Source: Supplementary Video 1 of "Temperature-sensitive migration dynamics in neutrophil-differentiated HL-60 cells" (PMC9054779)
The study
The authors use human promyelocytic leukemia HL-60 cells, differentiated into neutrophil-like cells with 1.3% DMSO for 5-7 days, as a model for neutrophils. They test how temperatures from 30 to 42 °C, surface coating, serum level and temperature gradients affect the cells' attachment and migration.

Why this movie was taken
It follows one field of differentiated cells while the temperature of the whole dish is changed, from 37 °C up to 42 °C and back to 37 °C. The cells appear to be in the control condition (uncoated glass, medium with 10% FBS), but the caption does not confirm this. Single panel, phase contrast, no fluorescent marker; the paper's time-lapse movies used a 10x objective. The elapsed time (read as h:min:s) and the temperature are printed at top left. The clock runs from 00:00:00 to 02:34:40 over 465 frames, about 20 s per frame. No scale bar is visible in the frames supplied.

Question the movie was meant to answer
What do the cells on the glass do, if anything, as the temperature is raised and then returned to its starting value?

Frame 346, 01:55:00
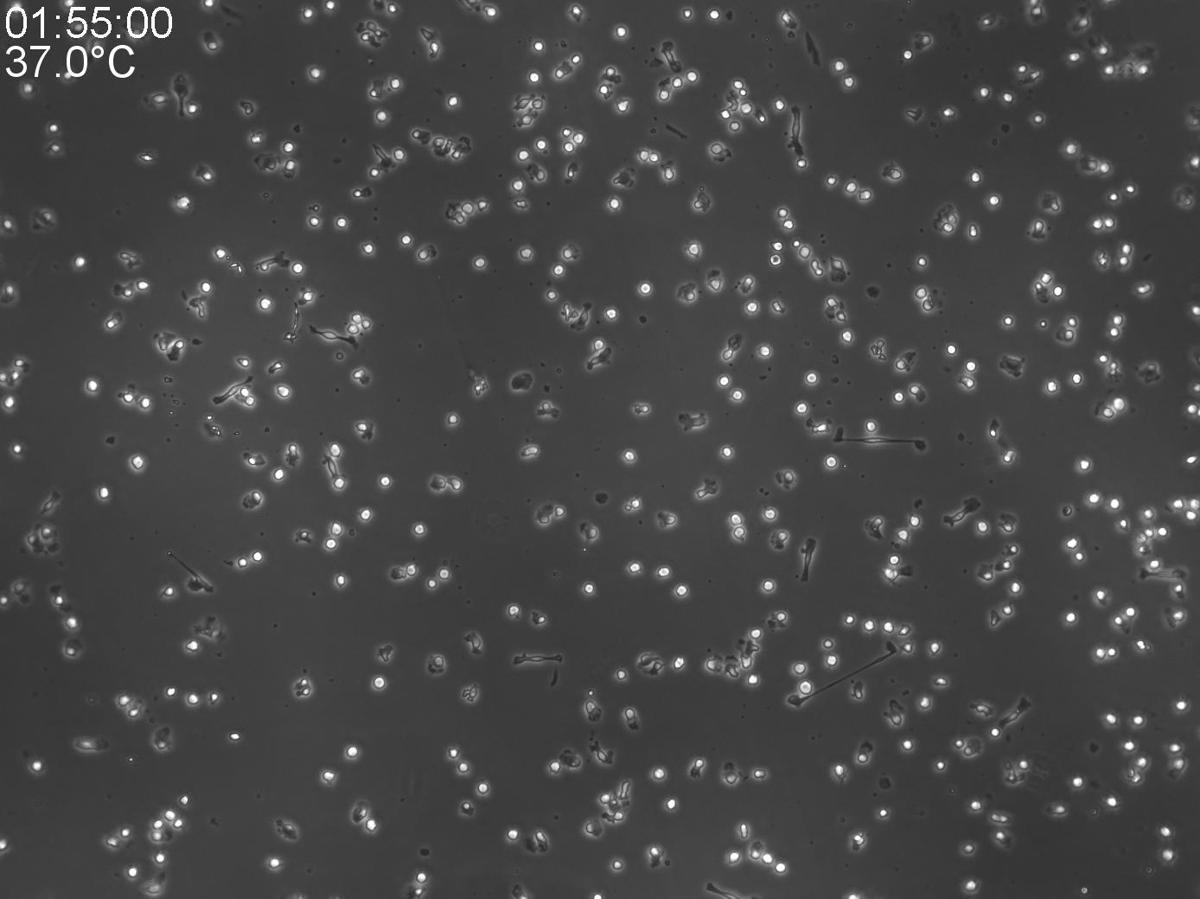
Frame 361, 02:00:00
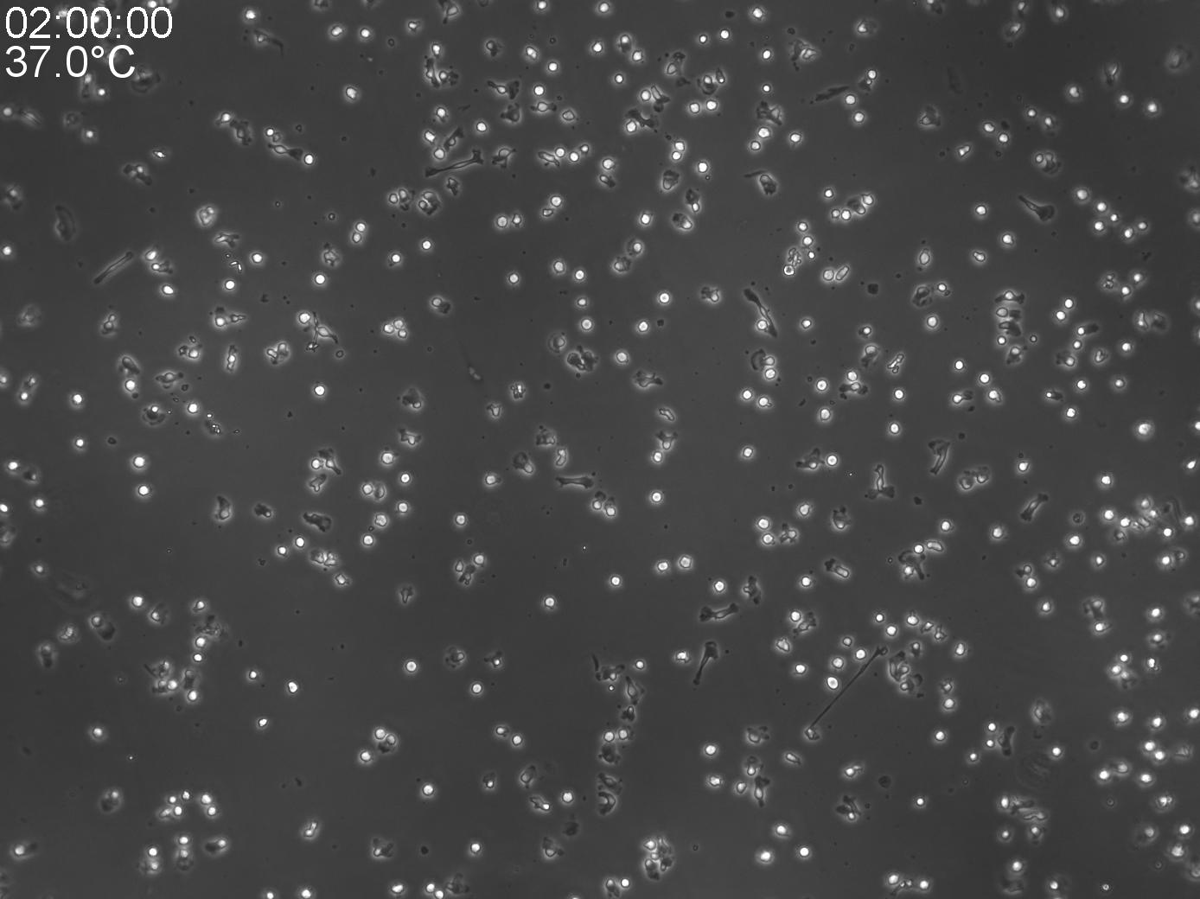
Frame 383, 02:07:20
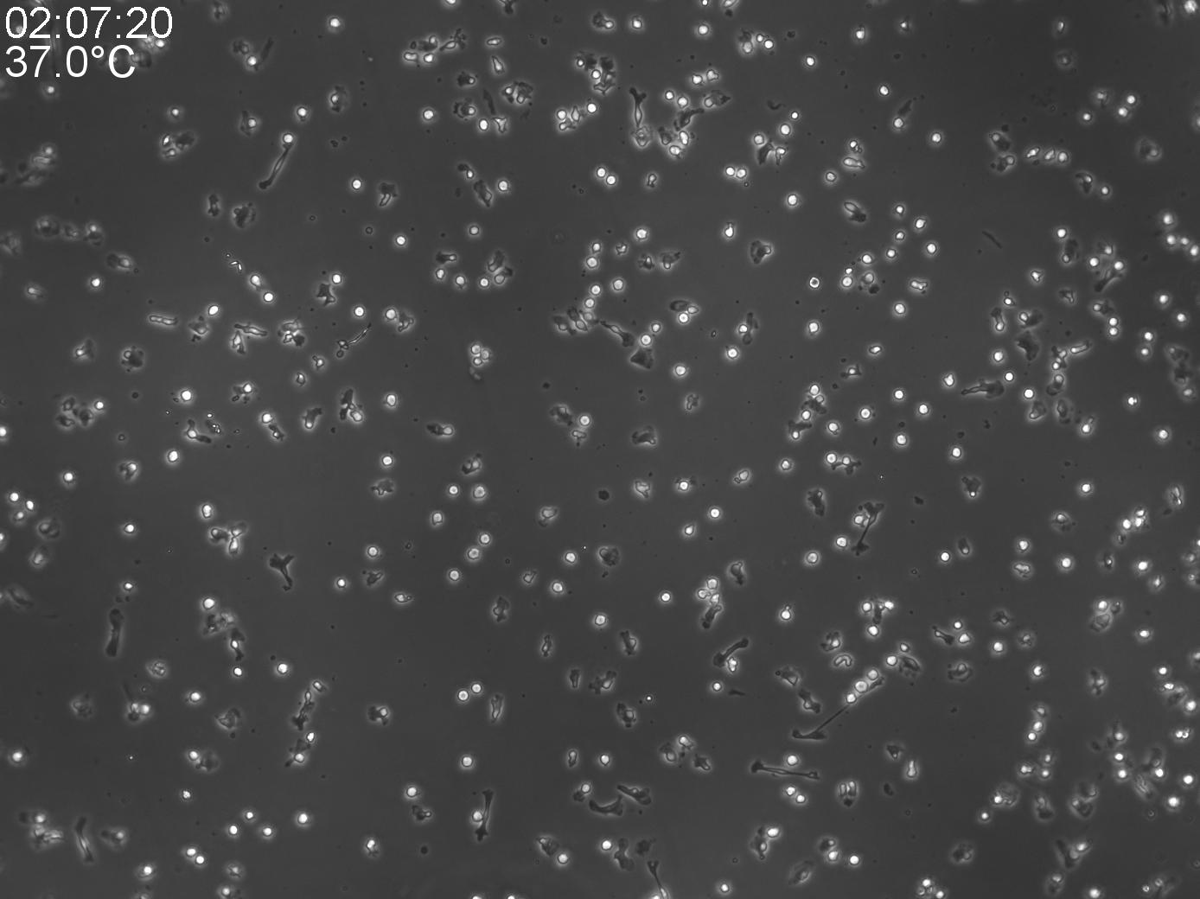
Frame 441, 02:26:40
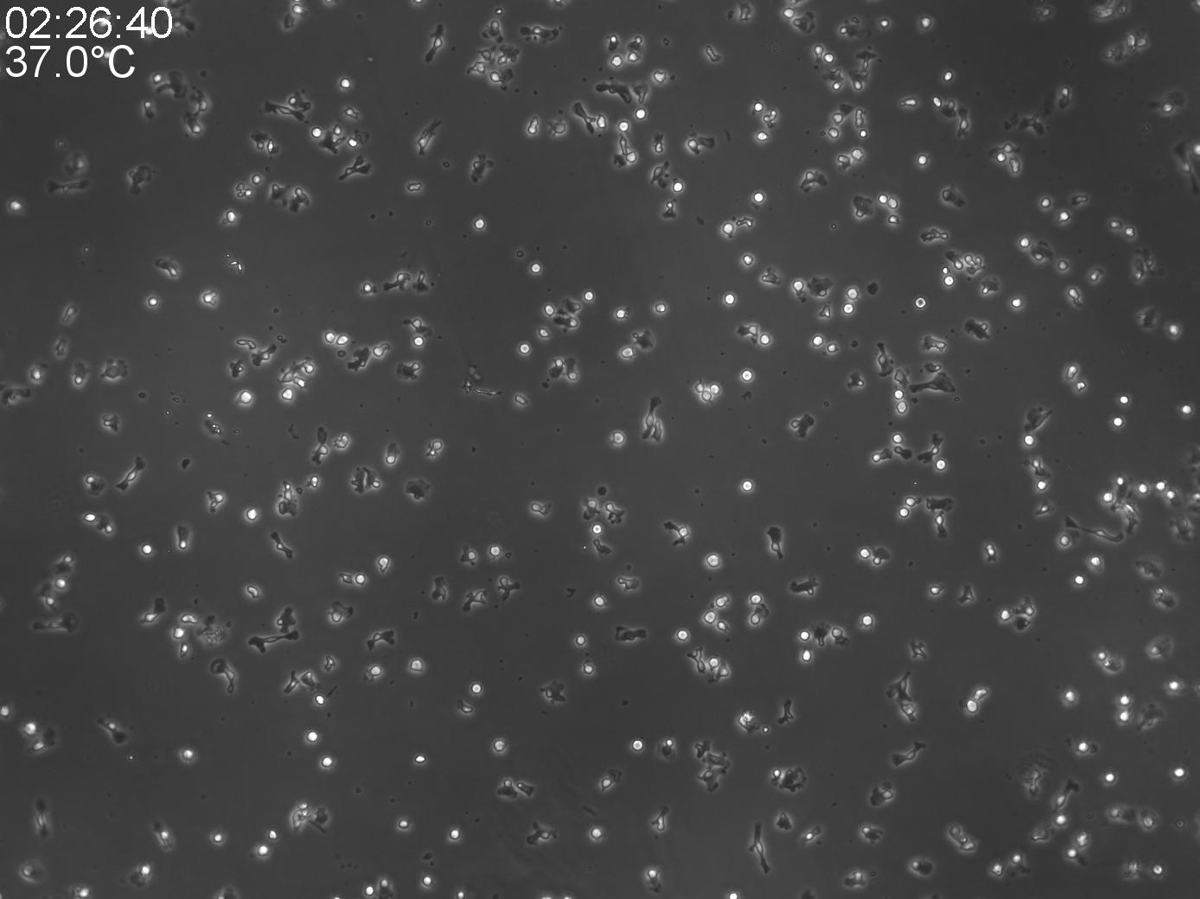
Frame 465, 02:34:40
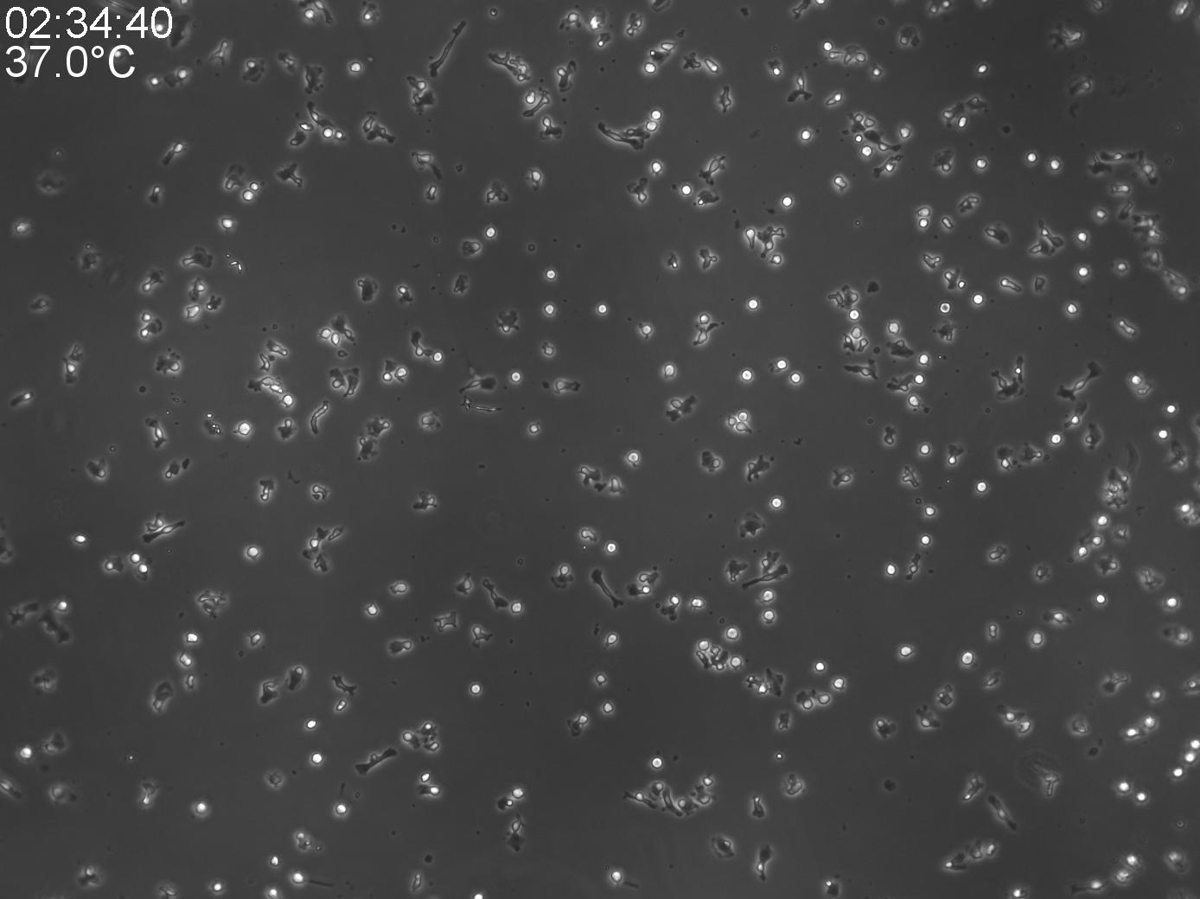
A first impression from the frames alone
Thin dark bodies without a bright cell body after heating: possible anucleate motile fragments. Seen: after the return to 37 °C, a few narrow dark objects lack the bright, thick body that almost every other cell shows. The clearest seems to change length and position by several cell widths between sampled frames, unlike the fixed dark specks, although continuous identity is not confirmed. Established: brief heating of human blood neutrophils spread on glass, in older work near 45 °C, can yield anucleate motile fragments called cytokineplasts, formed from lamellar cytoplasm. Inference: some stretched cells may have torn during or after heating and left crawling lamellar fragments. Very flat intact cells, soft focus or moving debris could look the same.

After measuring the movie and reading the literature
Dark slivers mostly drift with the liquid
Thin dark slivers without a bright cell body are really there, but they mostly move the way loose round cells drift, a similar one was there before heating, and the movie shows no clear crawling and no cell tearing.

Tests this claim needs and this movie cannot give: a nuclear and membrane dye, a known passive tracer at the same height, and a constant 37 °C control. What follows is about motion, not composition.

When the dish returns to 37 °C, narrow dark slivers without a bright cell body are seen in the upper right, and a detector finds them. The object the first reader followed is two: a thin line about 27 px long that ends against cells, and a wider ribbon about 36 px long.

Do they crawl? Loose round cells drift together, rightwards at about 3 px per frame early and after heating, slowing and reversing in between. Of 22 elongated track segments, 19 had enough drift to test; all 19 moved downstream, 18 within 45 degrees. Segments are not independent objects. Spread cells do not share the drift when numerous, so the stage is not moving. Four of six measured tracks kept their length within 8%.

Some results go the other way. Among the three segments in weak drift, one opposed it and one moved 4.5 px per frame where the median drift was 0.26. A dot beside that sliver also moved, more slowly, so local flow may differ from the global median; I did not measure it. Slivers run about twice, sometimes three to four times, as fast as round cells. Two of six tracks varied in length by about 20%. Agreement with the drift is poor at frames 160-200 and 435-465. The ribbon is tugged by cells and travels beside a round one.

Did heat make them? A free rod drifts at frames 2-12, before heating, but at frame 1 it touches a cell, so it may be cell-derived. Four later objects were already free when first seen in my crops; none was traced to a birth. Corrected candidates rise from 0.1-0.5 per frame (16-130) to 3.8-5.2 (346-400), but the first bin is 2.0, detection recovers only 52-64% of injected slivers, and cell tails are included. Passive shedding during detachment remains possible, about 20%.

The source paper reports heat detachment and reattachment and, in another chamber, convective transport; the parts read and Fig. 1 do not show slivers. The nearest opened paper on nucleus-free neutrophil bodies is an in vivo lung study.

Conclusion: the slivers are real; drift explains most of their motion (about 85%); crawling heat-made fragments are not supported. Their source and the cause of the drift are untested.

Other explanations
1. Crawling heat-made cytokineplasts. For: no bright body, more candidates around frames 346-400, two tracks change length, tracks 39 and 42 are not explained by the median drift. Against: 19 of 19 testable segments downstream; similar rod before heating; no birth seen. About 8%.
2. Heat-shed, passive cell remnants (compatible with drift). For: corrected 3.8-5.2 per frame at 346-400 against 0.1-0.5 at 16-130. Against: first bin is 2.0; about 10 elongated tracks start or run in 346-400, several perhaps the same object; a patch swept in would look the same; no tearing seen. About 20%.
3. Flat intact cells. For: low-halo cells exist (frame 10). Against: slivers are only 4-7 px wide. No nuclear stain. About 5%.
4. Stage drift. Spread cells do not share it: mean dx -0.6 (frames 1-30, n=451 steps), +0.5 (365-400, n=38), -0.6 (400-435, n=97), while round cells move about +3.1 to +3.2. At 280-346 the spread-cell mean is +3.3 and +4.9 but n=9 and 3, uninformative. Lag-20 registration under 1 px. Below 2%.

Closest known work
PMC9054779 (opened): this movie; detachment and reattachment reported, slivers not mentioned in the parts read.
PMC13419584 (passages opened, preprint) is nearest in idea: motile neutrophil cytoplasts without nuclear signal in inflamed lung. Same: nucleus-free neutrophil bodies. Differs: nuclear dye, in vivo, no heat, whole cell bodies with measured motility.
PMC4552846 (passages opened): leukocytes cut with a microneedle; nucleus-free pieces bleb.
PMC8230032, PMC4928115 (search openings only): membrane tethers of neutrophils under flow, a possible source, untested.
The classical heat-made cytokineplast papers were not found; known only from background knowledge.
Left as new: only that unreported slivers are visible in this movie; no new biology is claimed.

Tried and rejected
Summing frame-to-frame speck shifts as stage drift: rejected, many specks move with the flow. Loose halo threshold: admitted parts of ordinary cells, hence the elongated subset. Track 4, against the flow at frames 4-45: by eye a compact dark body, mostly still and displaced by neighbours, not a clear crawler. Counting thin bodies with a stricter filter: still includes cell tails. First detector run gave no output and was repeated. Local rather than global flow was not measured.

